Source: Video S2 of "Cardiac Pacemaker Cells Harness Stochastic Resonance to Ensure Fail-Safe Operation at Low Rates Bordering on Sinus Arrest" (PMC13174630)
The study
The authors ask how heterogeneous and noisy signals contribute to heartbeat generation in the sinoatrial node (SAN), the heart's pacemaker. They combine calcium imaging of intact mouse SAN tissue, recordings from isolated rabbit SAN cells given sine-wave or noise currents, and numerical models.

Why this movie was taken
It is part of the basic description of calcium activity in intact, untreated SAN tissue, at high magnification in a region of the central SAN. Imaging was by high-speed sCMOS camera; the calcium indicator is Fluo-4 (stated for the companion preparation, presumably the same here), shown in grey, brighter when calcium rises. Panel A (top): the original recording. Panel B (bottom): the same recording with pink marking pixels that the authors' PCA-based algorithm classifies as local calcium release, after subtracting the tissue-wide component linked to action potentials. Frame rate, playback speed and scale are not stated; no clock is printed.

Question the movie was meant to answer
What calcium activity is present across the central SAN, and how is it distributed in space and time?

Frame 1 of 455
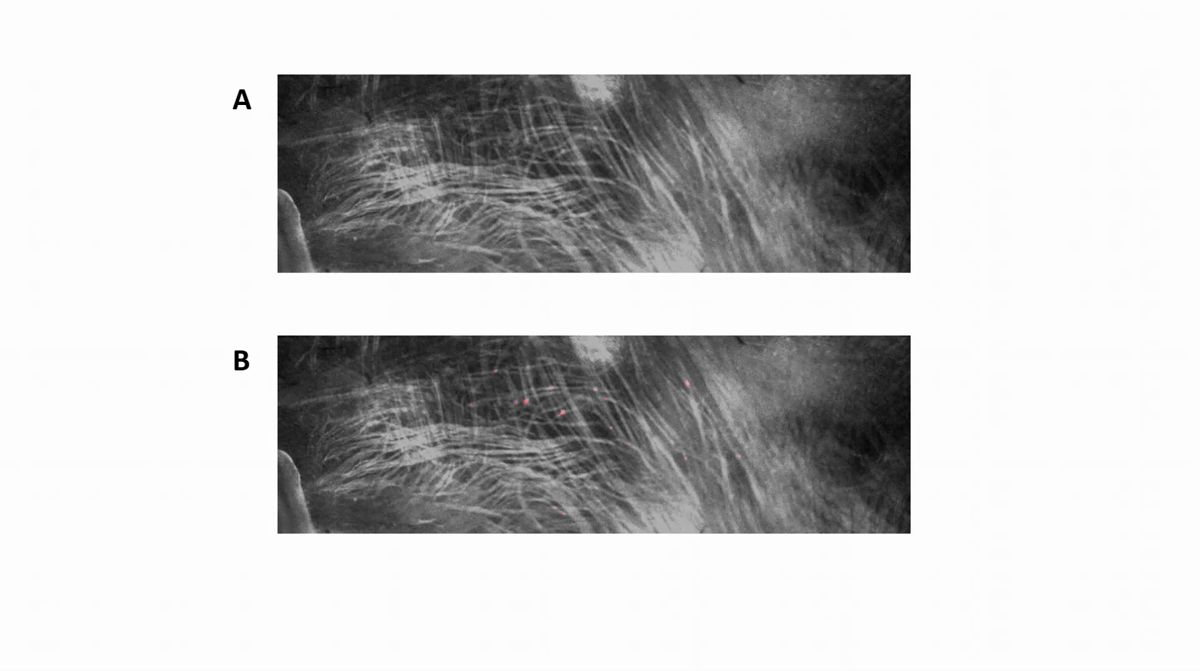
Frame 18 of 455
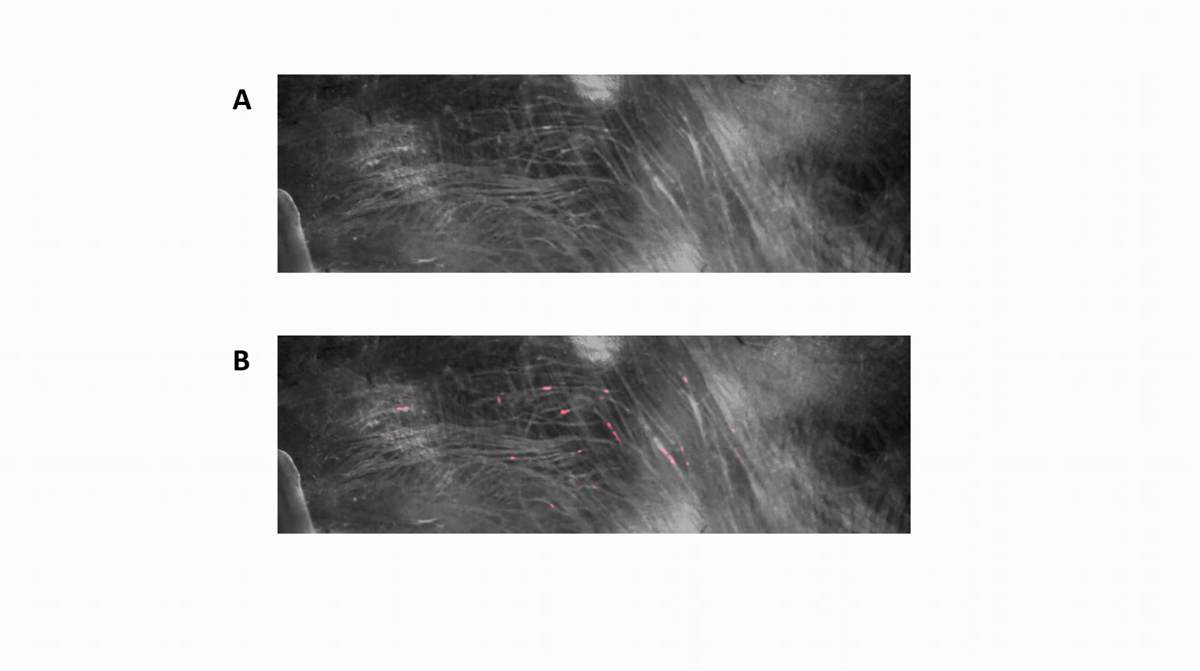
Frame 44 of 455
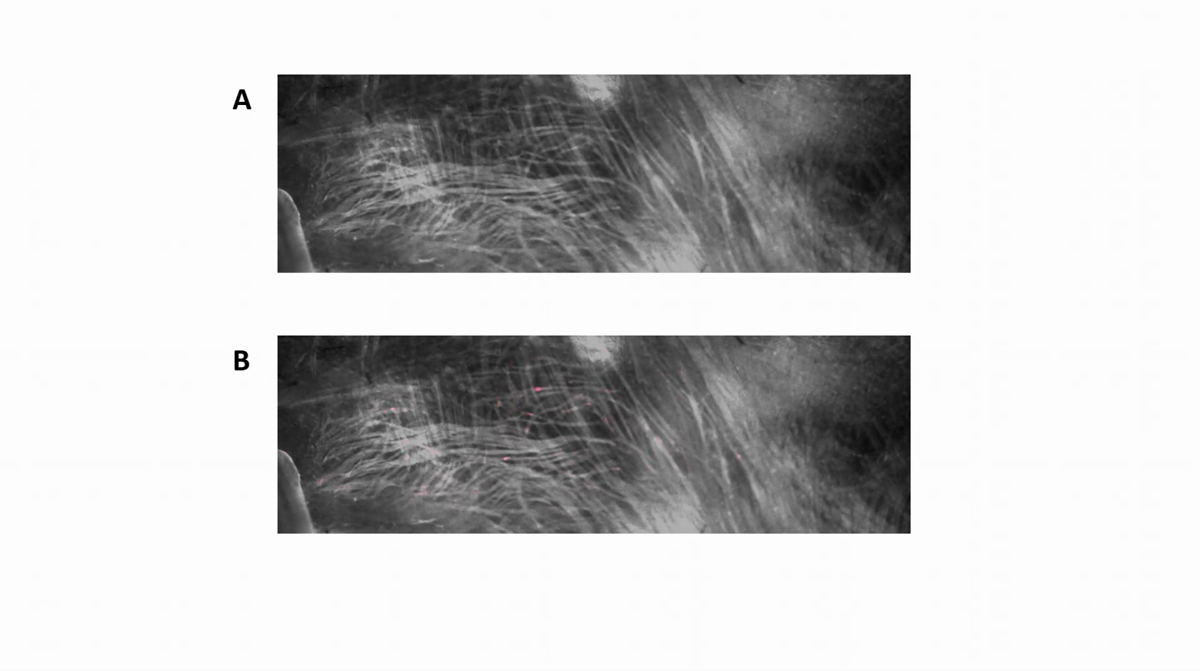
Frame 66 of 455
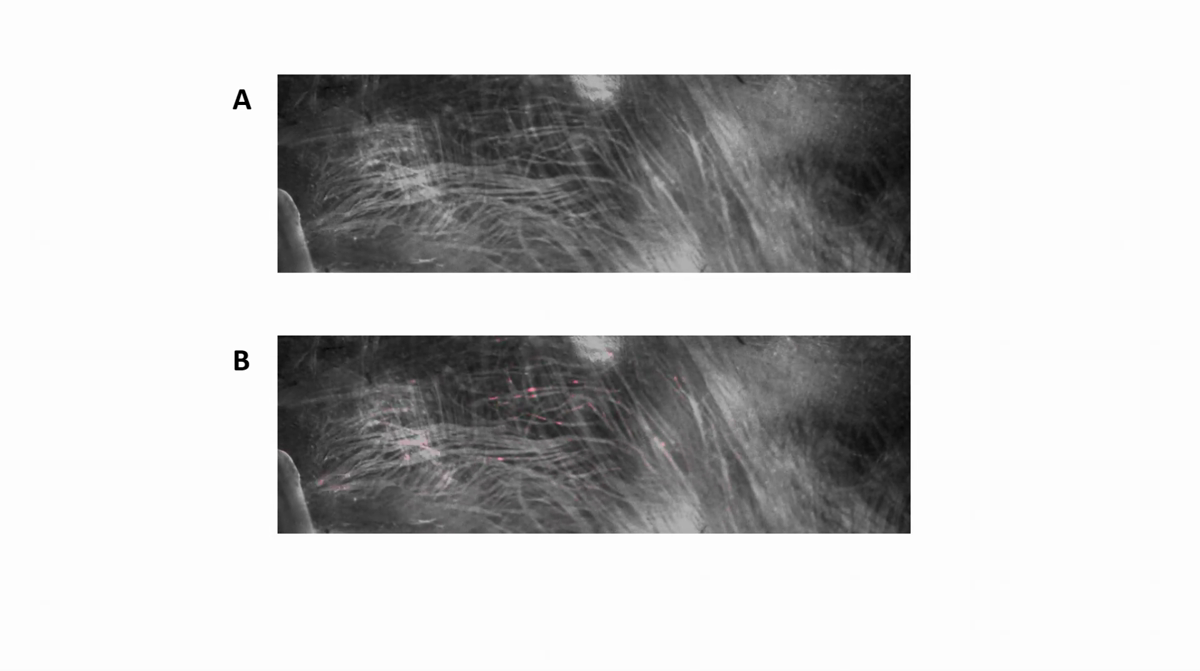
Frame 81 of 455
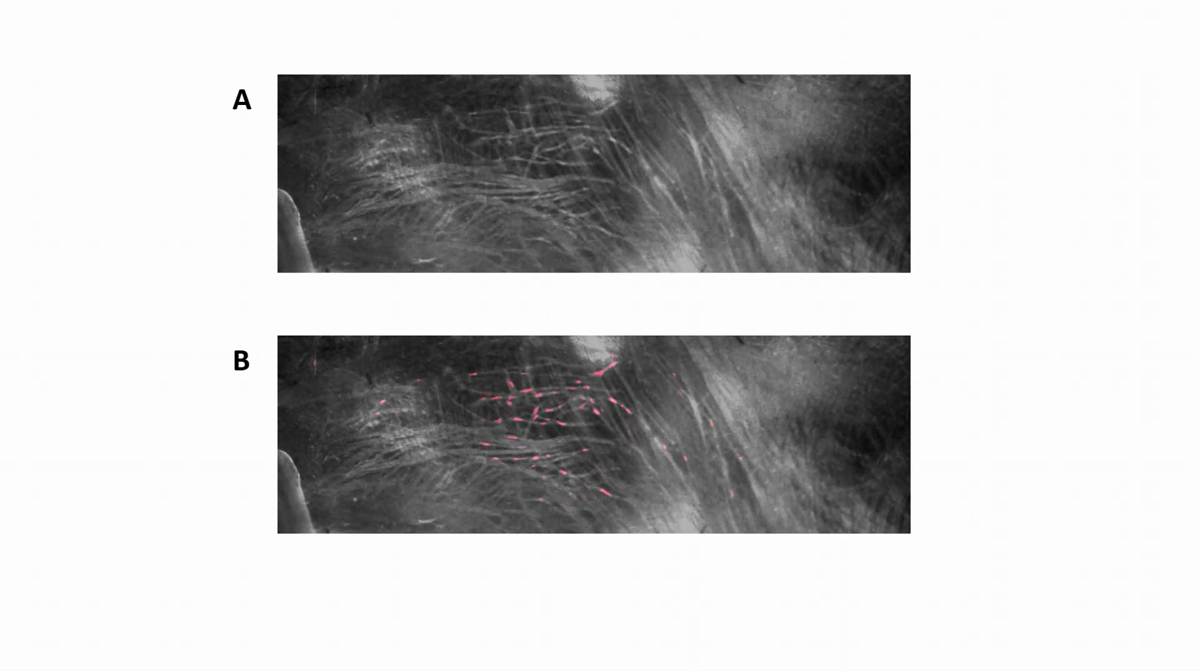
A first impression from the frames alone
Slow calcium waves travel along single strands through several heartbeats without being reset. Seen: marked sites move along their strands by roughly their own length per beat. On the upper strand runs were tracked over about frames 1-132, 145-277 and 327-455, crossing five or more shared upstrokes each. Many sites hold or gain Fluo-4 in the raw recording while the shared signal falls. Known: in a fully excited cardiac cell an action potential should recruit ryanodine receptors along the cell and leave them refractory, which should erase a wave. Inference: these strands either take little part in the beat-triggered release (weakly coupled or subthreshold pacemaker cells) or are another cell type, such as interstitial or glial cells lying among pacemaker cells. Either reading would change what a 'local calcium release' count in this tissue measures.

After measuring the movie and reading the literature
Slow calcium waves keep moving through heartbeats
In one recording of mouse pacemaker tissue, slow calcium waves on 7 traced strands each kept moving through two to six heartbeats without stopping, and the pixels carrying waves showed, as a group, much less of the beat's calcium flash than equally bright quiet strands nearby.

Limits first. No voltage, cell marker, depth section or drug test exists for these strands, so cell type and mechanism are untested. Wave pixels were selected from a mask made after the beat component was removed, which may favour beat-poor pixels; this was not tested. The reading that wave strands sit out the beat did not repeat in one of two other preparations.

What is seen. Kymographs along single strands in the unprocessed panel show continuous oblique tracks passing through the tissue-wide flashes, not sites lighting in turn and not motion (at most 0.15 px). All 16 hand-picked runs on 7 strands crossed at least two upstrokes, 7 of 16 four or more, 4 of 16 five or more. Upper-strand waves crossed 4, 6 and 5. Speed is roughly 50 um/s on Fig. 1C's axes (inferred). Opposing waves vanish on meeting. Waves crossing beats also appear on 10 of 10 chosen strands in the two preparations of Video S3, by eye.

Does the beat touch them? It does not stop them: simulated stalling would be five times the measured modulation. But a small modulation slightly exceeds chance (p=0.016), and brightness fell to 0.80 or less in 15 of 47 crossings, 11 of them on the contaminated lower strand. 'Not reset' stands; 'unaffected' does not.

Do the strands take part in the beat? In Video S2, wave pixels have a beat-to-structure contrast of 0.10 against 0.93 for equally bright quiet strands, in all four brightness bins. Yet 2 of 7 strands exceed their flanks at the beat. In S3, 5 of 6 SAN #1 strands lie below their flanks, but none of 4 in SAN #2 does, and the S3 pixel map is not decisive. So the inference of weak participation is supported for part of the strands only. Non-firing or poorly coupled pacemaker cells are likeliest; optical overlap, injured myocytes and interstitial cells remain.

Known already. The source names cell-width calcium waves along cells, cites Videos S1-S3, and plots this field in Fig. 1C. It cites non-firing cells. Stimulation-blind waves are known in damaged ventricle. What is left is the strand-wise count of beats crossed and the low beat contrast of wave pixels. Bychkov 2020, the likeliest precedent, could not be opened. This is a new case of a known kind, of moderate interest: some of what is masked as local release here may come from cells that do not fire.

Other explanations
1. Firing cells whose beat-triggered release is incomplete and spares the wave, or firing cells stacked above a silent wave cell: about 18%. For: beat stripes and waves together in 3 of 4 S3 SAN #2 strands and 2 of 7 Video S2 strands. Against: low matched contrast in Video S2.

2. Injured, calcium-overloaded, uncoupled myocytes ('agonal' waves): about 15%. For: such waves have constant speed and ignore stimulation. Against: published speed about 118 um/s in rat ventricle, changing over minutes; here several strands share a lower speed (calibration inferred) and waves recur in two other preparations. Dissection injury not excluded.

3. Non-myocytes (S100B+ interstitial cells, telocytes, glia, pericytes): about 11%. For: thin branching strands; such cells are described in the SAN meshwork. Against: cardiac-like wave speed; no staining, so untested.

4. Artefact of the PCA overlay, motion, or sites lighting in turn: about 1%. Tracks are in the raw panel and motion is at most 0.15 px.

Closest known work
Nearest opened: PMC13174630 (source; keyword passages). Same: names these waves as propagating along cells and plots this field. Left as new: counts of upstrokes crossed by single waves, the no-stall test, and the beat contrast of wave pixels.

PMC9842683 (opened): agonal waves in saponin-treated rat ventricle, constant velocity about 118 um/s, not influenced by stimulation. Same behaviour; differs in tissue and membrane damage.

PMC8259512 (opened): isolated mouse SAN cells, some with local calcium events only. Differs: isolated cells, no waves crossing beats.

PMC10150214 (review, opened): heterogeneous local releases in HCN4+ meshwork; S100B+ interstitial cells. No beat-crossing waves in passages read.

PMC3836769 (opened): NCX-knockout SAN cells keep local releases, no spontaneous waves.

PMC13419512 (opened): S100B-associated SAN cells in culture; no such waves in passages returned.

PMC9665107 (Bychkov 2020): not openable. Likeliest place for this to be already shown, so novelty is uncertain.

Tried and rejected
1. Apparent speeding-up after each upstroke (centroid tracking, faster within 8 frames of the upstroke in most runs): largely lost after removing beat templates (0.96-1.03), so thought mostly a tracking bias; but see 2.
2. That first speed-by-phase test was blind: its positive control failed to recover 30% modulation. Replaced by a phase fold with a working control, which leaves a marginal modulation (p=0.016), not dismissed.
3. On-strand versus flank beat amplitude: mixed, firing cells lie in the flanks, 2 of 7 strands above; brightness-matched contrast used as well.
4. S3 beat-contrast map: control weak, and SAN #2 came out opposite to the reading.
5. Side note: the thick oblique strand has a late response on alternate beats, 9 of 19 beats at 15-36 grey levels against 10 at or below 4: a 2:1 responder, not a travelling wave. Not pursued.

